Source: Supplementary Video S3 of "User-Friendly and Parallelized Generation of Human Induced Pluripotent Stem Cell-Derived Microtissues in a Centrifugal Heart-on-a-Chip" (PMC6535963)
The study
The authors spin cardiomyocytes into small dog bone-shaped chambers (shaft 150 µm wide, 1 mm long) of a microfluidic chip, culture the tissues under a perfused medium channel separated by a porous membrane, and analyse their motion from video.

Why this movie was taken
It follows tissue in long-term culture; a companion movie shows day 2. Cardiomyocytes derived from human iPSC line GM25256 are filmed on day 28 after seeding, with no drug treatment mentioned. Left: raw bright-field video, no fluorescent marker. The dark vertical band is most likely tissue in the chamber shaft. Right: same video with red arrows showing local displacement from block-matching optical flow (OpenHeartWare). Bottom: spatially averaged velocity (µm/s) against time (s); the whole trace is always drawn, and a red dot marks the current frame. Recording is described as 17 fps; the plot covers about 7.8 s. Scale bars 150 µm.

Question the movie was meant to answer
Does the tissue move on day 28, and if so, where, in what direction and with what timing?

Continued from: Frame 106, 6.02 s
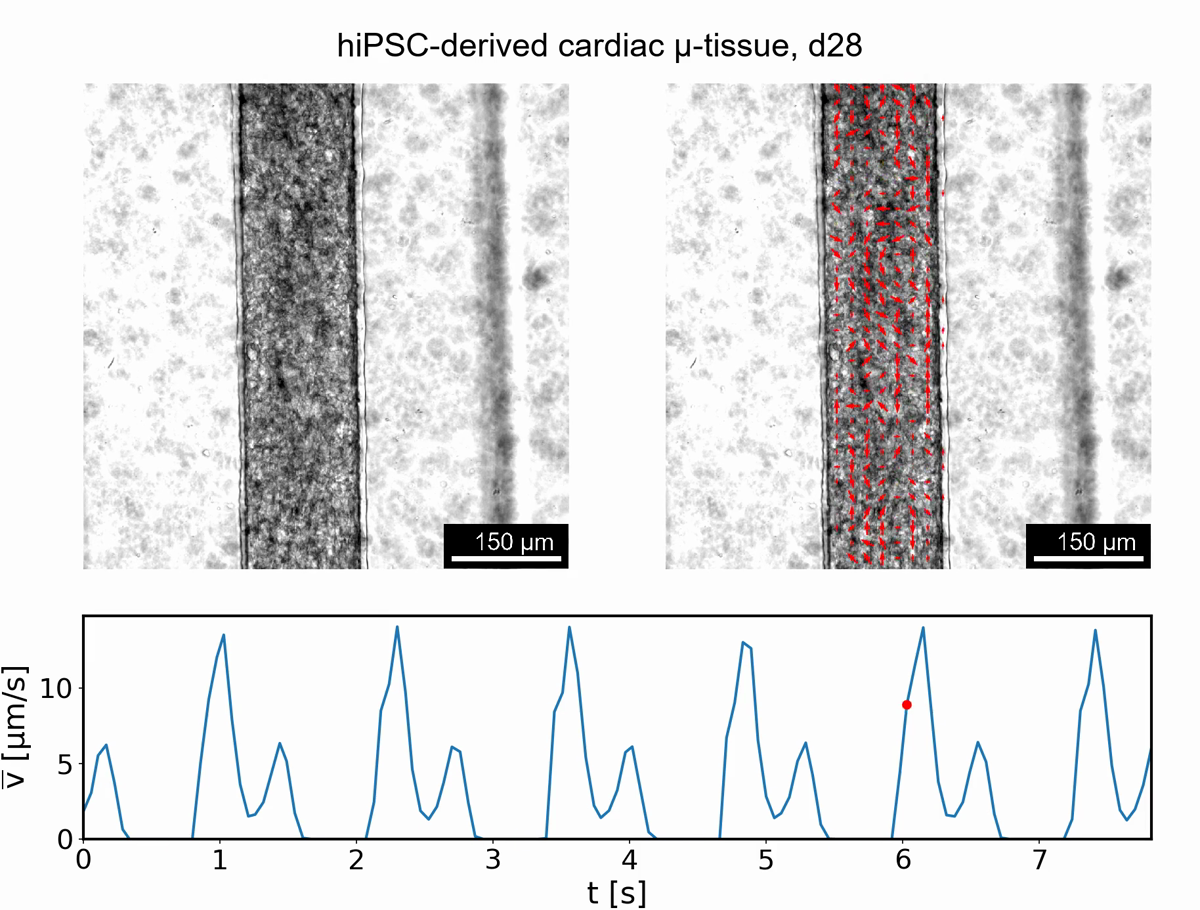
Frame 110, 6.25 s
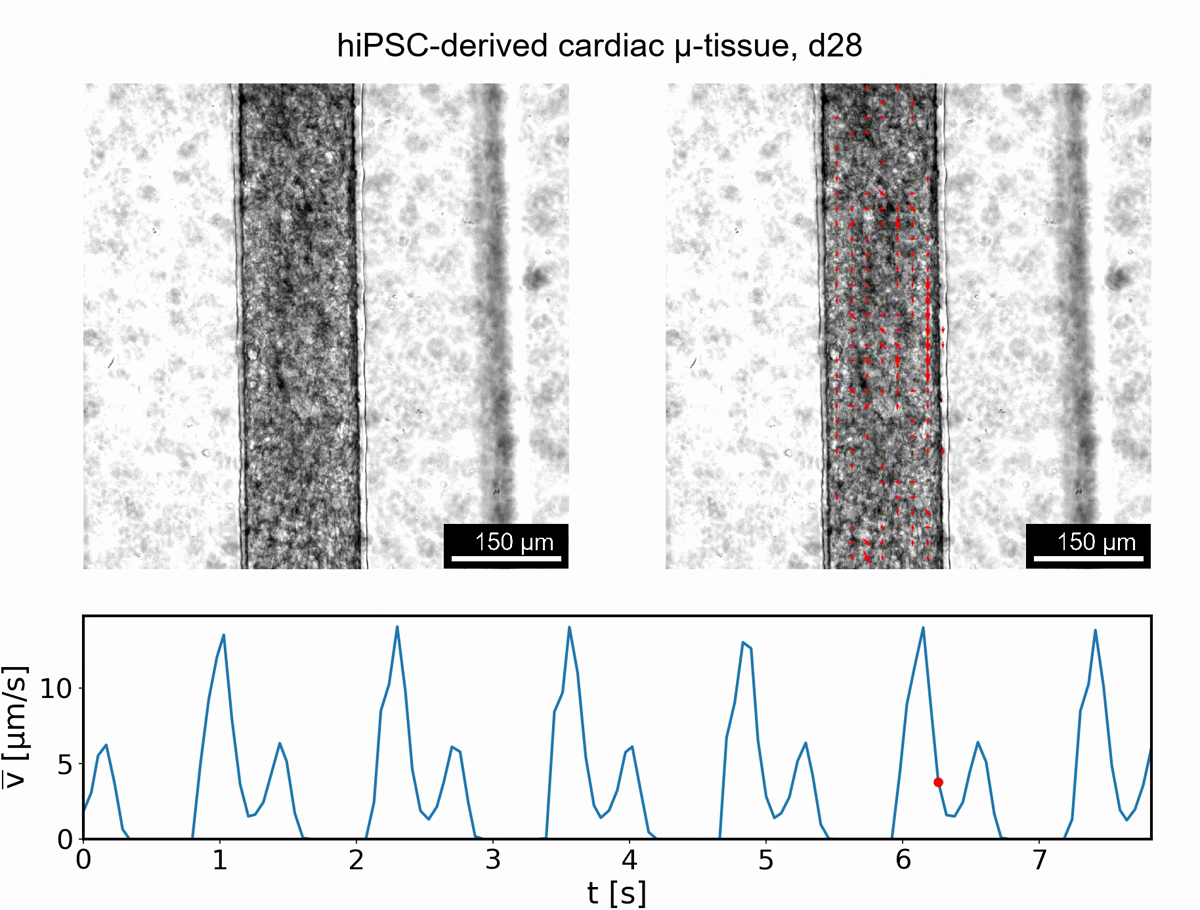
The cardiomyocytes complete most of their fifth full shortening and slow toward peak contraction, probably with many cross-bridges still attached but increasingly held by their surroundings. Mean speed rises from 8.9 to 14 µm/s at 6.14 s, then falls to 3.8 µm/s, adding up to roughly 3 µm of average travel since onset. The beat therefore shows no measurable fatigue.

At 6.08 s, long lengthwise arrows in the side band and just inside it point toward end B, reversing the opening shift. Sideways motion joins at 6.14 s, and by 6.25 s motion persists mainly along about 150 µm of the side band.

The band does not shorten evenly. Its middle has moved about 2.2 µm toward B, its part near end A about 1.9 µm and its part near end B only about 0.3 µm. The stretch between middle and end B has thus shortened by nearly 1%, while the stretch toward end A has been drawn slightly longer. If both ends of the tissue are anchored, stronger cells can shorten only by stretching weaker ones, and this fits. Small arrows just outside the tissue reflect at most about 0.2 µm of motion, so the band's larger displacement belongs to the tissue, though edge matching may exaggerate its outermost row.

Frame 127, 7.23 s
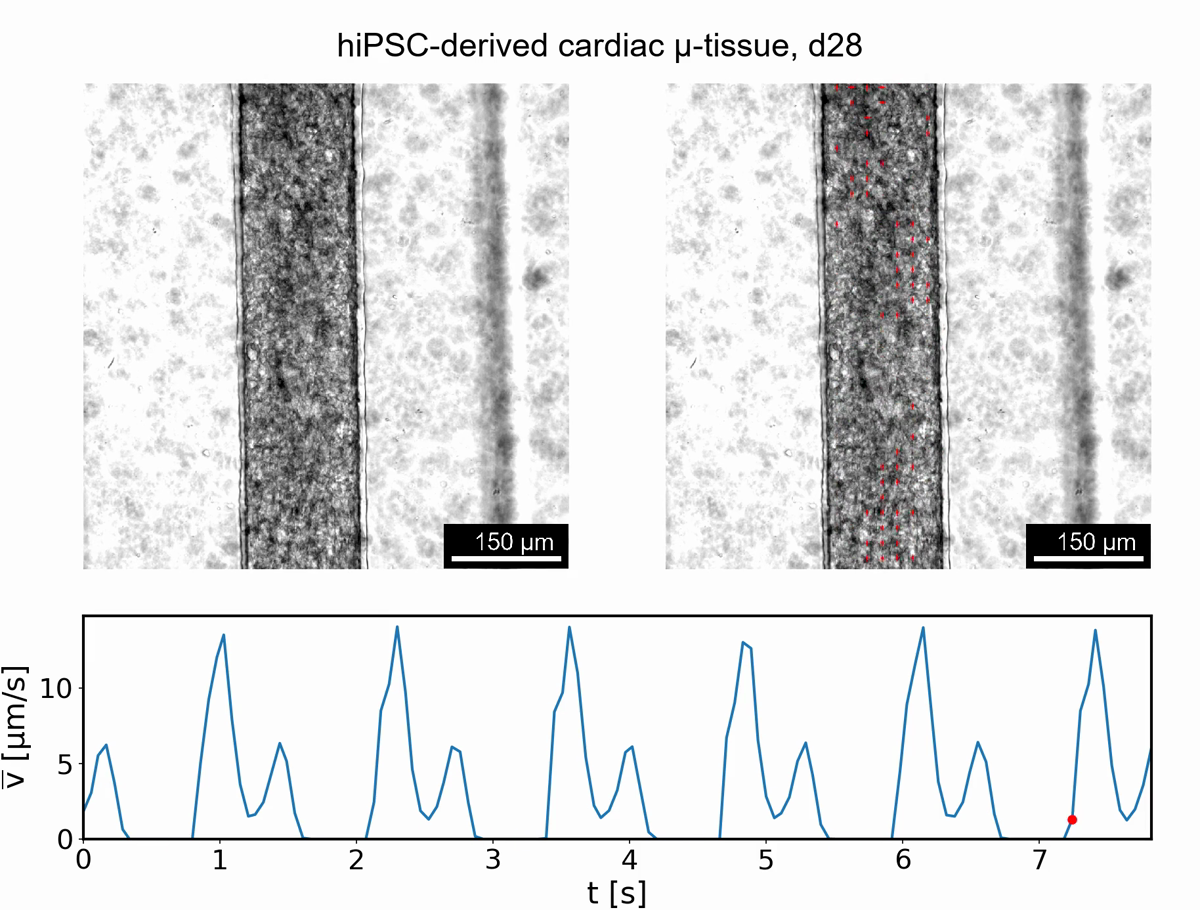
The cardiomyocytes finish their fifth relaxation, rest and begin a sixth contraction, probably as the first calcium released recruits enough myosin to produce detectable strain. Mean speed dips to about 1.5 µm/s, peaks near 6.5 µm/s and reaches zero by about 6.77 s; motion returns around 7.2 s and is still only 1.3 µm/s here. Onset again follows the last by about 1.3 s.

Relaxation repeats its order: the side band near end A moves back first, at 6.42 s, then the longest arrows lie in the middle of the strip and just inside the band at 6.60 s, with the opposite edge recoiling the other way.

The new beat registers first in separate patches near both ends and along the inner side band, but these are only where motion clears the detection limit. Nearly all of the strip shifts toward end A, by about 0.2 µm on average and least in the opposite middle. Movement of cells about 500 µm apart within one frame favours rapid electrical spread over slow mechanical handover, and the common direction again suggests a brief pull from nearer or beyond end A.

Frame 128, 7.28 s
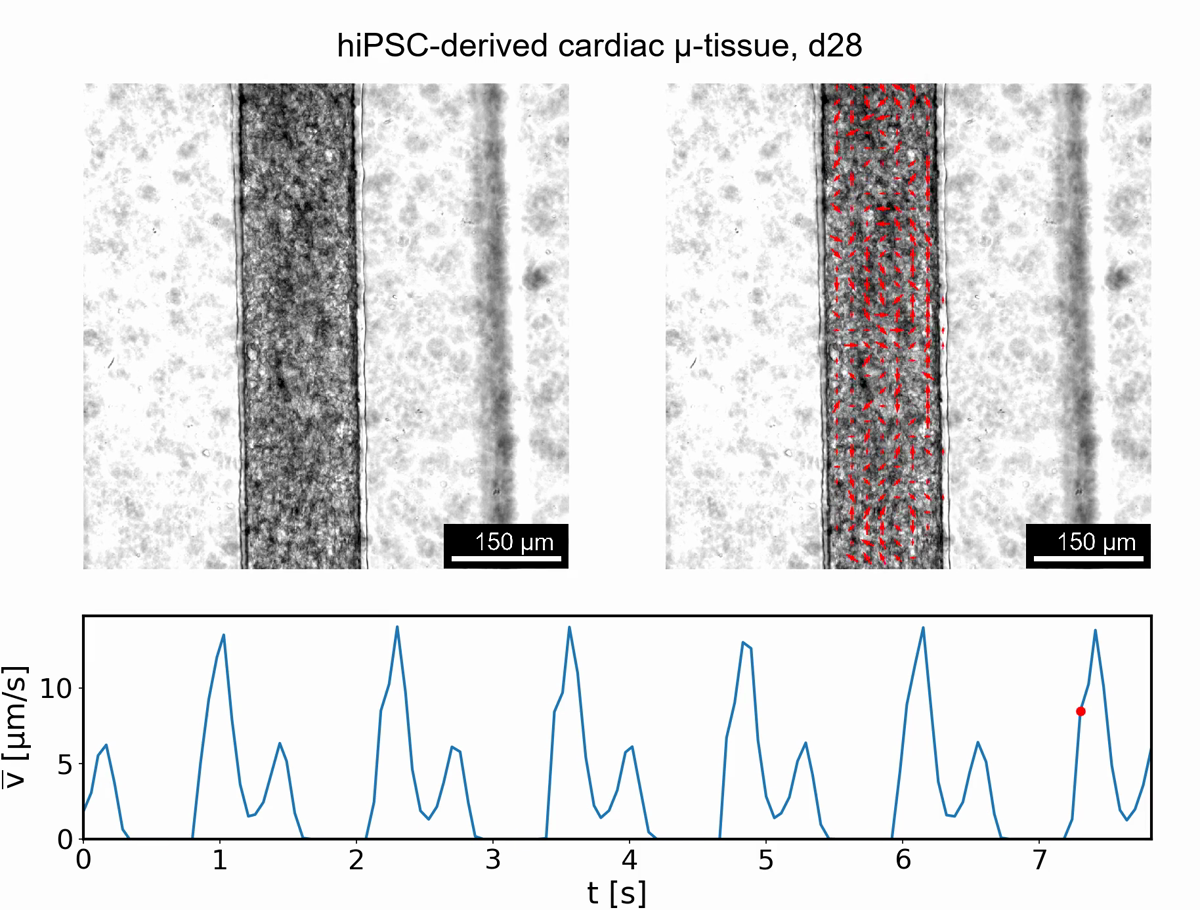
The cardiomyocytes enter the fast part of their sixth contraction, probably as rising calcium frees more actin sites for myosin across the strip. Mean speed jumps from 1.3 to 8.5 µm/s in one frame, about 0.5 µm of average travel, and the middle, which showed almost no detectable motion a frame ago, now moves obliquely and in mixed directions.

The strip is caught between its opening shift and its main stroke. Long lengthwise arrows along most of the side edge still point toward end A, where the edge will have travelled more than 1 µm, while many cells inside the strip already move toward end B.

Along that edge, the stretch nearest end A has also turned toward B, so opposed arrows meet within roughly 100 µm. The same pattern appeared at 2.18 s. It marks the place the reversal has reached along the edge, coming from end A, and need not mean that the cells there are unusually strong or compliant. Earlier build-up of force in the interior and near end A, or looser attachment there, could set this order. The smaller arrows just beyond the tissue edge show that edge matching may still contribute.

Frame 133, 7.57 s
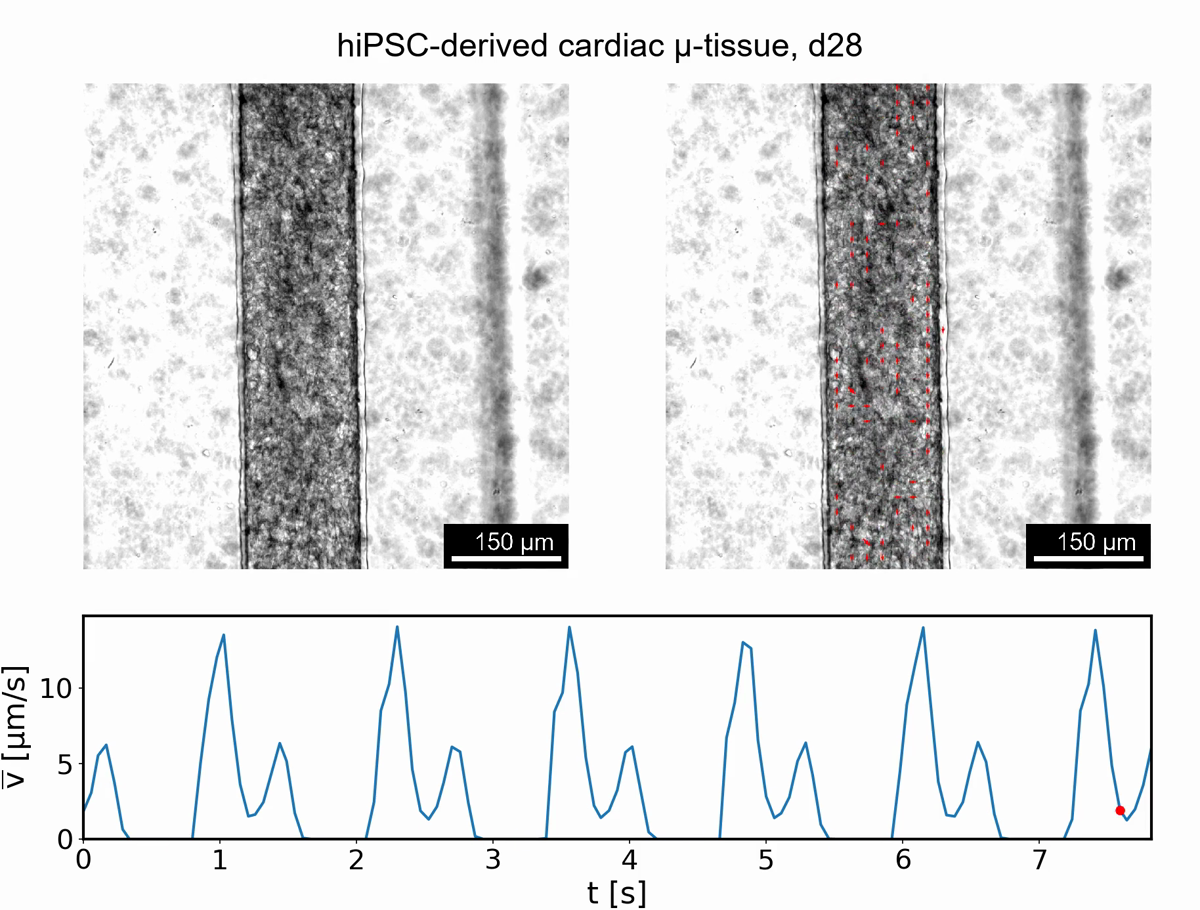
The cardiomyocytes complete most of their sixth full shortening and near peak contraction, probably as cross-bridge pull comes into balance with stretched matrix and anchored ends. Mean speed rises from 8.5 to 13.8 µm/s at 7.40 s, then falls to about 1.9 µm/s, again adding up to roughly 3 µm of average travel since onset. The cells end about 1.2 µm from rest, in almost the same positions as in earlier beats. The movie thus shows no loss of stroke over six beats.

The two-step rise seen at 3.50 s returns. Speed lingers near 10 µm/s at 7.34 s, while long lengthwise runs toward end B fill much of the strip and part of the side edge is still turning. Sideways motion joins at the peak, as the opposite side swings toward end A and the loop closes. The step therefore probably marks the passage from opening shift to main stroke.

By 7.40 s the whole side edge moves toward B, so the reversal has run its length. Motion again lasts longest along the middle of the side band, to 7.51 s; the short scattered arrows left at 7.57 s do not show whether recoil has begun.

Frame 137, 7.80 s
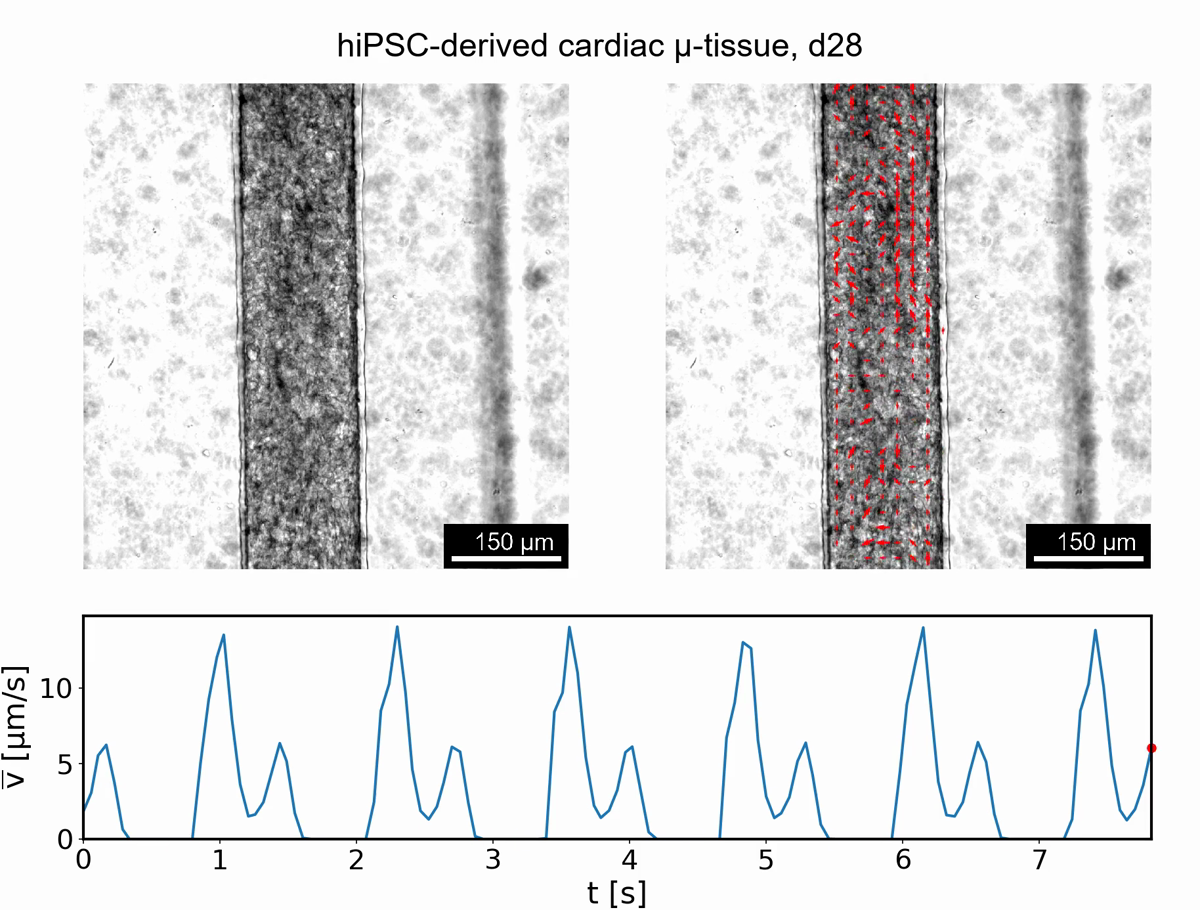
The cardiomyocytes pass peak contraction and enter the fast part of their sixth relaxation, probably because calcium removal frees cross-bridges and lets stretched matrix recoil. Mean speed dips to about 1.3 µm/s at 7.63 s, then climbs to about 6 µm/s, adding roughly 0.5 µm of average travel.

Short lengthwise arrows first gather near end A of the side band as before, lengthen there by 7.74 s, and spread toward the middle and the opposite side by 7.80 s, with oblique motion joining. Cells near end A have gone back about 0.7 µm, those in the middle only about 0.4 µm, so the stretch between them, already longer than at rest, lengthens further while cells toward end B still hold most of their shortening. End A is thus early to move, but its cells need not be early to relax: recoil beyond the field could pull them.

The movie stops before this relaxation finishes. The day-28 tissue beats regularly, about every 1.3 s, with a brief shift toward end A, a fast main stroke led by the side band toward end B, a slower return in the opposite direction and a pause of about half a second. Motion alone shows neither force nor calcium handling.

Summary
After 28 days, the iPSC-derived cardiomyocytes still beat as a connected strip. In such cells an action potential releases calcium, myosin shortens the cell, and SERCA and the sodium-calcium exchanger then clear the calcium. The movie shows only the resulting motion. It opens at the end of a beat, with a return peak near 6 µm/s at 0.17 s. Six contractions follow, their plotted speed leaving zero near 0.80, 2.1, 3.4, 4.7, 5.9 and 7.2 s. Each begins with a brief shift of nearly the whole strip toward one end (A), lasting about a frame. The tissue then reverses: a band along one side moves about 2 to 2.5 µm toward the other end (B), the middle of the opposite edge moves about 1 µm toward A, and sideways motion links them in a loop. Mean speed peaks at about 13 to 14 µm/s, dips to 1–2 µm/s, then rises to about 6 µm/s as the cells return to rest. About half a second without detectable motion separates the complete beats. Stroke size does not fade, and the movie ends during the sixth relaxation.

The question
Yes, the day-28 tissue moves. Timing is clear: onsets fall about 1.3 s apart (about 47 per minute), varying by about a frame, and each complete beat pairs a fast peak with a slower one. Location is clear within the field: motion spans the strip (4.70 and 6.02 s), and the side band travels farthest. Direction is also answered: the main stroke carries the side band toward end B (0.97 s) and the second peak carries it back toward A (1.43 s), with the opposite edge moving the other way. Over roughly nine-tenths of the strip the return opposes the main stroke, and it ends at the starting position, so contraction and mechanical relaxation are well separated. The full chamber ends, force and calcium were not seen.

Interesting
First, contraction adds up to roughly 3 µm of average travel, but the return to only about 1.3 µm. The difference is mainly path: cells first go toward A, then back past rest, and finish only about 1.25 µm away, which the return covers apart from about 0.1 µm of slow creep. I am confident of the detour, not of its cause. Cells nearer or beyond end A may develop force first. Faster imaging of the whole chamber, with calcium, would test this.

Second, the displaced pattern is almost identical from beat to beat. The side band shortens by nearly 1% between its middle and end B while its other half is stretched, and in relaxation the part near end A moves back first. Lasting differences in alignment, stiffness or attachment could explain this. Sarcomere staining and stiffness mapping would help.

Third, the rhythm is slow and steady with no pacing mentioned, suggesting a stable intrinsic pacemaker. The companion day-2 tissue beat about every 2.5 s with a similar peak speed, but two recordings cannot show a trend. I am confident of the regularity over six beats, not of its source. Voltage mapping could locate it; blocking the pacemaker current with ivabradine could test its mechanism.

